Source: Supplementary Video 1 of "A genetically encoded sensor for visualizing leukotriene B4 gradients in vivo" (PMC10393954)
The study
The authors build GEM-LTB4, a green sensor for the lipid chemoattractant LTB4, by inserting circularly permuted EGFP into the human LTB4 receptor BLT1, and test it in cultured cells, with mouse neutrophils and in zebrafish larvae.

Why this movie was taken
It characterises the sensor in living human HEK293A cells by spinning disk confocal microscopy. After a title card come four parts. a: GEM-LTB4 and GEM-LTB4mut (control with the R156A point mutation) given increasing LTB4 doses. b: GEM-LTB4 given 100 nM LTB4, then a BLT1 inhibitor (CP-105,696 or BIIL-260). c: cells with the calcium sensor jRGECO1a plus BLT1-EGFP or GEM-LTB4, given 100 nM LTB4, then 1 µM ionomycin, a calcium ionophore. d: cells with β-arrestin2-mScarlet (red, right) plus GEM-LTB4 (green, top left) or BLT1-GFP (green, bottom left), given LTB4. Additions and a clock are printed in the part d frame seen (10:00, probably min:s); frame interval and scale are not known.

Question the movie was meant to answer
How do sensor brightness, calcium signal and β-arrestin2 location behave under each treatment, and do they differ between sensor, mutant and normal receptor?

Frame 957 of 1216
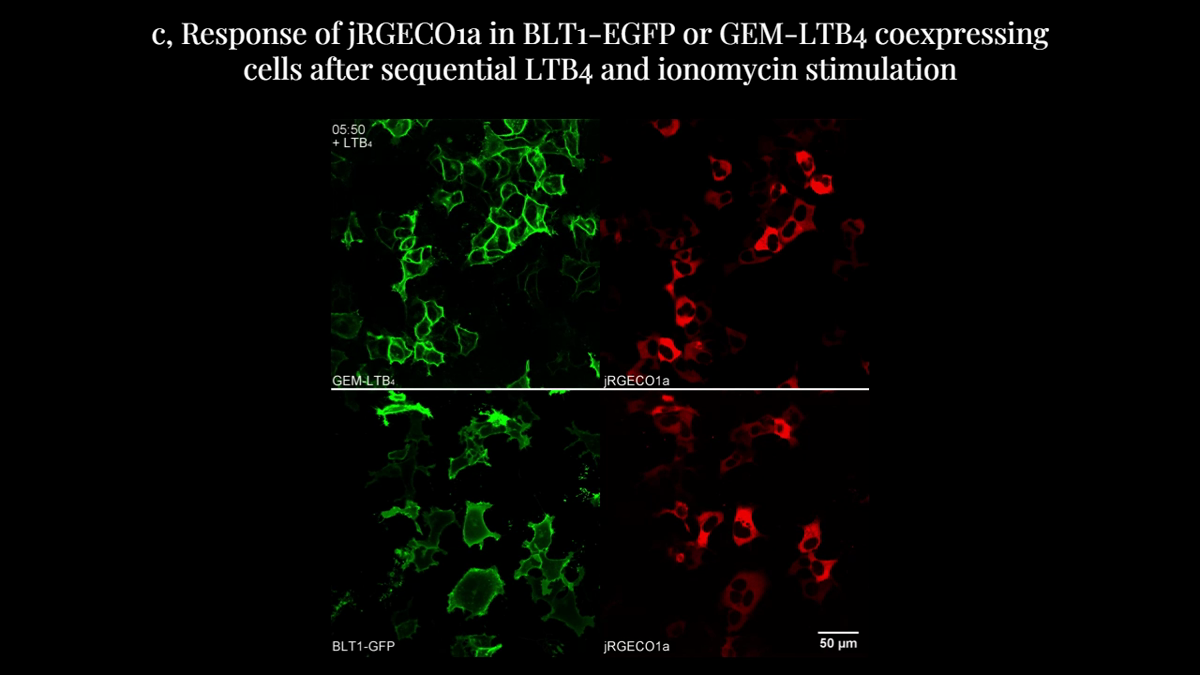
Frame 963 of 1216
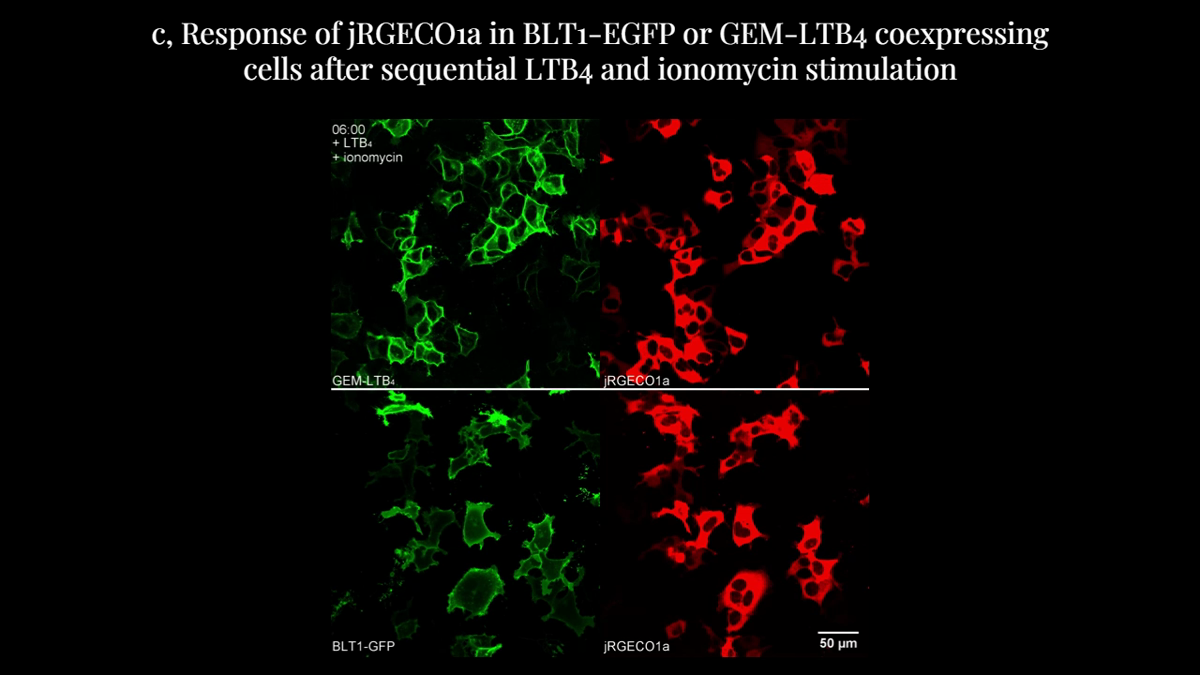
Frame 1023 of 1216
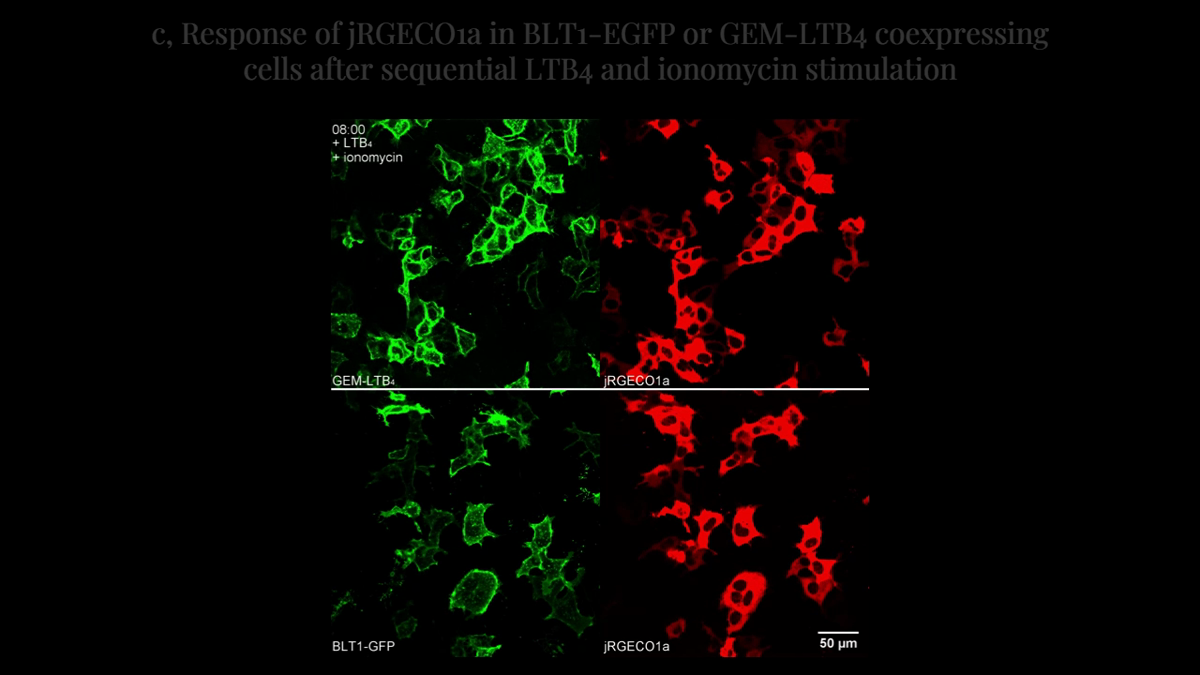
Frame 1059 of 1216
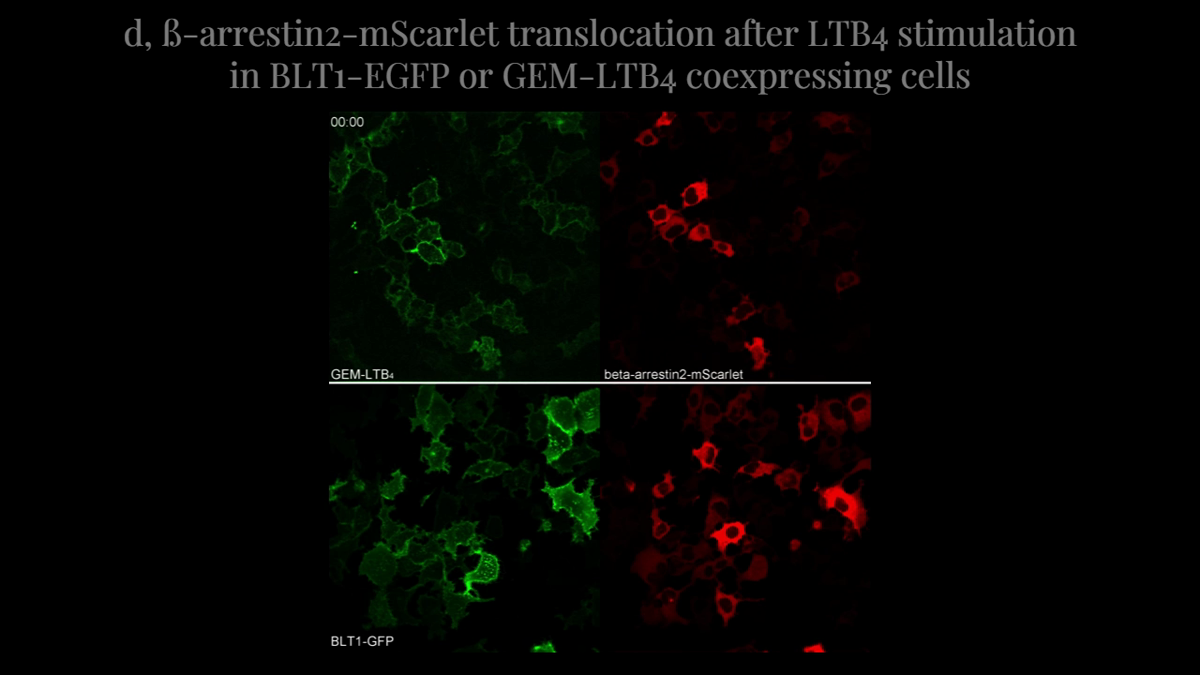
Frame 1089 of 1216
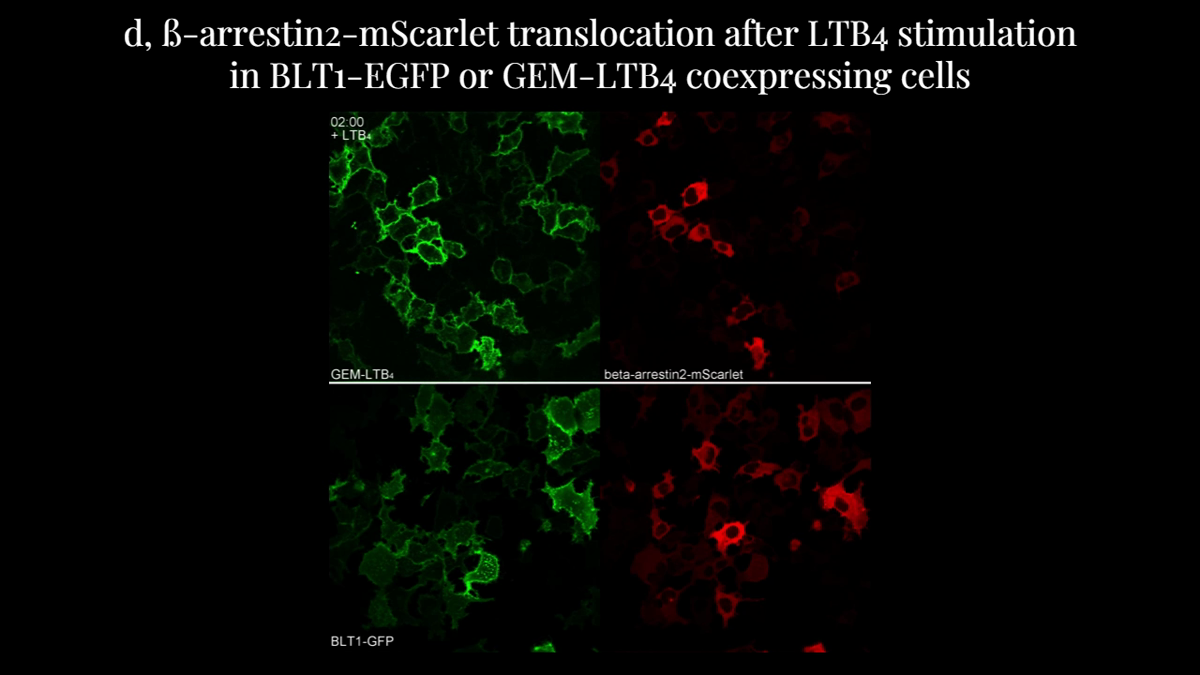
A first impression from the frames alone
Delayed second rise of GEM-LTB4 under sustained calcium with no new ligand marked. Seen: after a step at 06:00 that may be spill from jRGECO1a, GEM-LTB4 borders gain about another tenth and interiors gain more, while jRGECO1a is level or falling. BLT1-EGFP borders lose a few percent. Known: cpEGFP sensors can respond to pH, and ionomycin exchanges calcium for protons. Inference: the sensor may report intracellular pH, membrane crowding or a calcium-dependent change in receptor state. If so, signal in calcium-active neutrophils could be misread as LTB4. Display saturation of jRGECO1a weakens, but does not remove, the argument against spill.

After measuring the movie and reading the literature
Sensor brightens again about a minute after ionomycin
In the one field filmed, an LTB4 sensor already lit up by its ligand grew roughly 30% brighter about a minute after a calcium ionophore was added, while a GFP-tagged receptor in another field did not; the cause was not tested.

HEK cells carrying GEM-LTB4 brighten with LTB4 and hold steady. Ionomycin is added at 06:00; about a minute later they brighten again. The rise is real in this movie, but its cause is untested: there is one field per construct and no mutant, no LTB4-free ionomycin control and no pH measurement.

Two events must be separated. The jump at addition is largest where jRGECO1a is brightest (1.11x against 1.02x with little red), as spill would be. The later rise, between 06:40 and 08:00, appears in 49 of 62 GEM tiles, median +29%; in BLT1-EGFP 4 of 55 tiles rise and 21 fall. The GEM panel gains 27%, BLT1 loses 3%. Without ionomycin the sensor does not rise again in parts a, b or d.

Is the late rise also spill? Unsaturated red stays flat and one cell with hardly any red doubles. But the support is thinner than a first pass suggested: only 7 of 11 low-red tiles rise, median +11%, and 1 of 3 with the least red; of 19 small low-red regions 10 rise and 5 fall. None of 13 low-red BLT1 tiles rises. Spill is unlikely as the main cause, not ruled out everywhere.

Both constructs become punctate, roughly doubling in count, so ionomycin rearranges the membrane generally. Brightening does not follow texture in GEM tiles, so crowding is a poor account. More LTB4 is also poor: the dose is near plateau and the clearest cell ends about four times above basal. Red area and sharpness are constant, yet the red image slowly changes, so a shape or focus effect in this dish remains at 20%.

My leading inference, at 35%, is alkaline pH acting on cpEGFP: the authors' calibration covers the median gain. Against it, 18 of 62 tiles exceed the largest alkaline gain they measured, and calcium entry acidified PC12 cells in a paper I opened.

The paper does not plot green after ionomycin; its calcium trace ends at 7 min. It already warns about pH and advises the mutant control. The worry that ionophore signals pass for LTB4 is weakened by its fish: mutant and zileuton larvae showed no comparable late rise, though zileuton rose slightly early and none was ligand-loaded.

Deciding test: ionomycin on GEM-LTB4 and R156A cells without jRGECO1a, with and without LTB4, with 405/488 ratio and pH clamp.

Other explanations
(1) Calcium-driven membrane remodelling changing the sensor's state or surroundings, about 25%. For: delayed, asynchronous onset; puncta in both constructs. Against: BLT1 puncta form without brightening; normalised texture correlates with brightening at -0.44 in GEM tiles and lags it in 7 of 8. Crowding alone is disfavoured by the +27% panel sum. (2) Shape or focus change in this dish, about 20%. For: single plane, one field per construct, red image slowly changes, some low-red regions rise while others fall. Against: red area and sharpness constant; no green gain in BLT1. (3) More ligand, better access to an internal pool or higher affinity, about 12%. For: interiors gain most; ionomycin opens reserve membrane in HEK cells (PMC8371123). Against: 100 nM is near the plateau; c32 goes 12->28->50; 5 of 62 tiles end above 3x basal (includes spill), where the sensor normally gives about 2x. (4) Late spill or green jRGECO1a, about 8%. For: late gain has a positive red coefficient (0.119, R2 0.22); 21 of 23 high-red tiles rise but only 7 of 11 low-red and 1 of 3 with red <5; red ceiling hides the brightest cells; the BLT1 display shows no spill step, so BLT1 is a poor spill control. Against: c32 and flat unsaturated red.

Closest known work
Nearest opened: PMC10393954 (source), same sensor, pH calibration and caveat. Left as new: only the unplotted late green rise after ionomycin in this field. PMC8371123 (opened in passages): ionomycin in HEK cells drives scrambling and >50% membrane expansion, with later massive endocytosis; no GPCR sensor. PMC12595458 (opened in passages): ionomycin-induced scrambling; no GPCR sensor. PMC4094512 (opened in passages): calcium entry acidifies PC12 cells through PMCA; different cells and stimulus, and the direction opposes the pH reading. Abstract or opening only: PMC3460999 (ionomycin used for PIP2 depletion), PMC8660884 (calcium sensors confounded by pH). Searches found no direct report of ionophore-induced, ligand-independent brightening of a GRAB-type sensor and no other LTB4 sensor; the search covers titles and abstracts of open papers only.

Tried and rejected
First channel registration stopped at the search limit and was replaced by 269 px. The tile brightness-puncta correlation of 0.76 scales with intensity; normalised it is -0.44. The per-object low-red mean of a check is contaminated by an object at the panel edge. The low-red tile median of 1.22 shrank to 1.11 with a 06:40 baseline, so spill exclusion was narrowed. A check onset times run about 10 s late after a probable duplicate frame; a check clock times replace them. c26 (red 0.0, 10.8->15.7) rises partly before 06:40 and is not used as a main example.

